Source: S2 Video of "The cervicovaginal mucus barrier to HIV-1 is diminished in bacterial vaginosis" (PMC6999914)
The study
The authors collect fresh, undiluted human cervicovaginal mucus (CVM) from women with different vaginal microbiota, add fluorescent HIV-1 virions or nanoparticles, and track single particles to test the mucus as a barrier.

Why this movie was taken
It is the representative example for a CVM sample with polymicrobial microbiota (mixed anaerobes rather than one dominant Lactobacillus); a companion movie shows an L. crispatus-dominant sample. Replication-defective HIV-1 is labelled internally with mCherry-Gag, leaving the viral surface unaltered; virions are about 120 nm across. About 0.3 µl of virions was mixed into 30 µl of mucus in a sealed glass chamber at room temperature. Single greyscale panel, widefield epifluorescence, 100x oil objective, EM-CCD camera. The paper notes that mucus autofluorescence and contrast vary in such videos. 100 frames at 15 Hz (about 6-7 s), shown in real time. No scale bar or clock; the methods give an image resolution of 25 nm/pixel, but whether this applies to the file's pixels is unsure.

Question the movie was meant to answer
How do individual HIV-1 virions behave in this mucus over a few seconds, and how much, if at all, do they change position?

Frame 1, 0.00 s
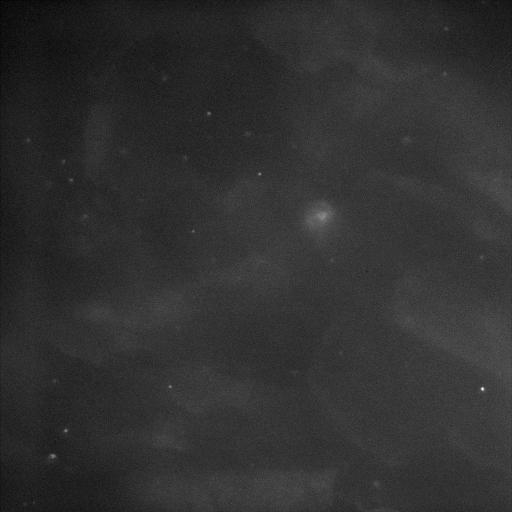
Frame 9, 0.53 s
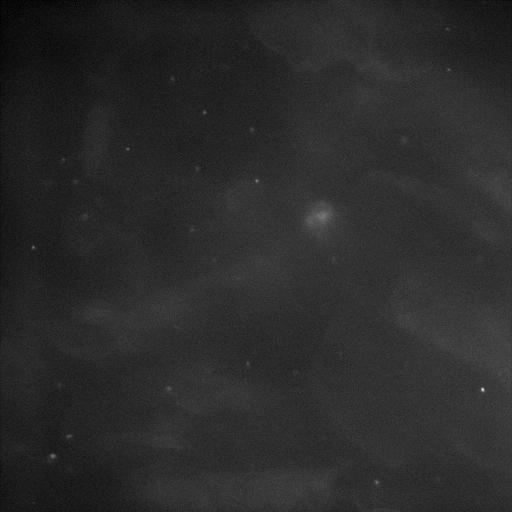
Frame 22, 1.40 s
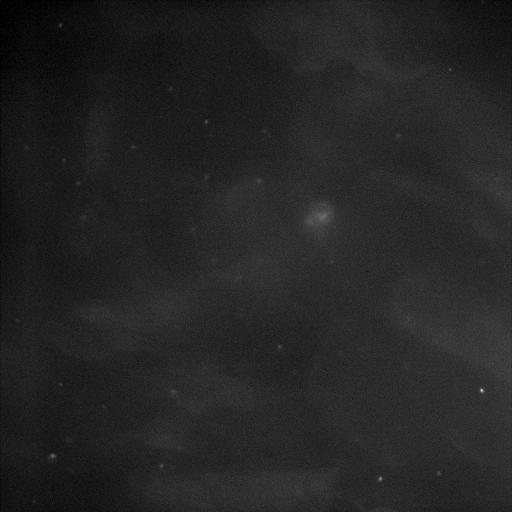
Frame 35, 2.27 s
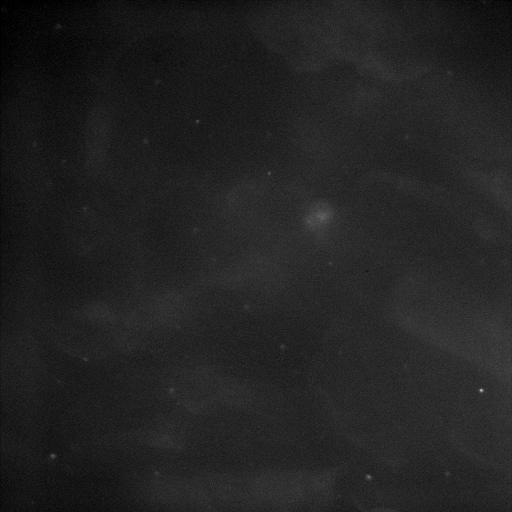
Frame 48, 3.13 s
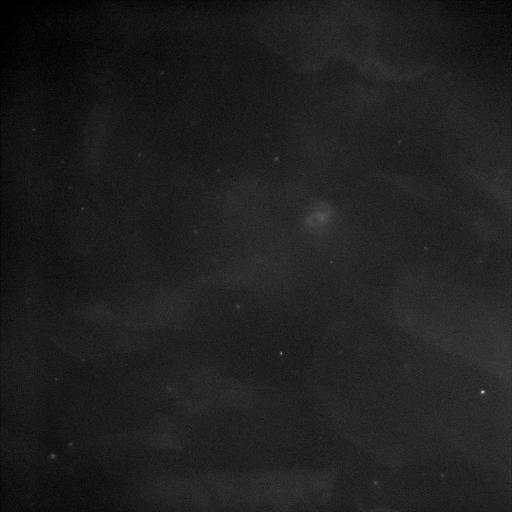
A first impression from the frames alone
One particle switches twice between held and free, and is recaptured close to its first site. Seen: it stays fixed to about 0.1 spot width until 1.33 s and wanders with ordinary mover steps until about 2.7 s. It is then fixed again a few spot widths from the first site until about 4.3 s, and then leaves. The surrounding autofluorescence does not move. Inference: this looks like second-scale reversible binding, in contrast to permanent trapping. Recapture so near the release point suggests a local patch or strand with several weak sites, or one pocket that opens and closes. If common, a mobile/immobile split from short tracks would really be a time average over switching virions.

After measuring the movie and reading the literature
One HIV particle sticks, frees, sticks, frees
In vaginal mucus where most HIV particles wander, one particle (1 of 55 tracks) sat still for about 1.3 seconds, wandered for about 1.3 seconds, sat still again for about 1.7 seconds a short way off, and then left; what held it was not tested.

Most HIV tracks in this polymicrobial mucus wander throughout, and the paper presents the movie as free diffusion. One track of 55 does something different, and the first reader described its motion accurately. What holds the virion was not tested and cannot be tested with these files.

I fitted its position in every frame. It stays at one point for frames 1-21, its spread (about 0.15 px) hardly above the fit error. It moves for frames 22-40 with steps up to 3 px, pausing loosely at frames 29-36. From frame 41 to 66 it is fixed again, to about 0.1 px, and then leaves. This is not slow luck. Among 38 other movers the longest run of steps under 0.6 px is three, against 20 and at least 25 here. In 200,000 simulated diffusing particles with focus loss no run exceeds ten. A fixed object stays put, others keep moving, and each site is empty when the spot is at the other.

Is it one virion? Probably. Against it, its brightness falls to 0.48, the lowest of 12 tracks. For it, the track has no gap, the fall is mostly gradual, and a new tracked virion would appear in the right place and time about twice in 10,000. Even a swap would leave two releases.

The best reading is reversible adhesion lasting one to two seconds. A cage is unlikely, because excursions are far smaller than a virion. The spot is blurred in hold 1 and sharp in hold 2, suggesting different depths and arguing against one flat glass surface. A faint cell-like outline surrounds the place, so cell, biofilm and mucin are all possible partners.

Two parts of the interpretation fail. The sites are 8.2 px apart, while ordinary movers travel a median 7.3 px in the same time, so nearness needs no special patch. And 36 of 55 tracks are persistently mobile, so this movie does not show a population of switchers; two more tracks show possible captures only. In the L. crispatus movie none of 30 tracks switches.

The paper's searched text and opened HIV figures (2, 5, 6, S1, S5, S7) give pooled or per-virion mobility at one second, no switching. PMC6764938 searched herpes virions in cervicovaginal mucus for such switches and found about 1% candidates. What is left as new is a single, unusually complete HIV example. That polymicrobial mucus fails through faster release rests on one selected particle, and other held objects in the same movie show no release.

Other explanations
1. Two virions in turn, swapped near frame 37 (about 7%). FOR: flux ratio 0.48, outside the 0.54-0.70 of the other bleaching tracks, and a 2.4 px jump with dimming at frames 36-37. AGAINST: mostly gradual decline, ordinary jump size, mid-to-late fall (0.57) within other tracks (0.47-0.98), flux back to 340-367 at release, low chance of arrival. Even a swap would leave two separate releases; only 'the same virion was recaptured' would fall.
2. Tight pocket that opens and closes (about 5%). AGAINST: no residual movement and two pockets at different depths needed.
3. Sticking to the coverslip (about 5% for both holds). AGAINST: different focus. Not excluded for one hold.
4. Loose tether during frames 22-40, so never truly free: not excluded (stays within 9.3 px of both sites, as many movers do).
5. Chance stillness or focus loss in ordinary diffusion, drift, frozen frames, hot pixel: rejected.
6. One patch with clustered weak sites: not needed to explain 8.2 px, not excluded.

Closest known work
PMC6764938 (relevant passages opened). Same: virions in human cervicovaginal mucus, reversible binding, explicit search for switches between free and immobile. It finds 1.12% and 1.24% candidates (near its false-discovery rate), concludes switches are rare in 20 s, and says paths have at most one or two. Differs: HSV with IgG; it looks for one switch point. Our 1 of 55 (95% interval 0.05-9.7%) agrees with rarity. LEFT AS NEW: one HIV example, in polymicrobial mucus, with three switches in under 5 s.
PMC5635012 (relevant passages opened): weak, short-lived bonds trap particles, by theory and Matrigel; no such HIV track in those passages.
Search openings only: PMC3517622 (pseudorabies virus), PMC4198190 (influenza), PMC4928780 (IgG in mucus and shed vaginal cells).

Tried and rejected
Drift, duplicated frames, hot pixel, chance slow steps; diffusion with focus loss, simulated. Identity swap: unlikely, not excluded. Search for other double switchers by rolling SD and two-state HMM: none clear. The HMM also flags slow or dim particles (63,161; 214,260), which look continuous and were not counted. Clustered-site claim: not needed. Claim that the mobile/immobile split is a time average over switching virions: not supported, 36 of 55 tracks persistently mobile, 1 fully switching.

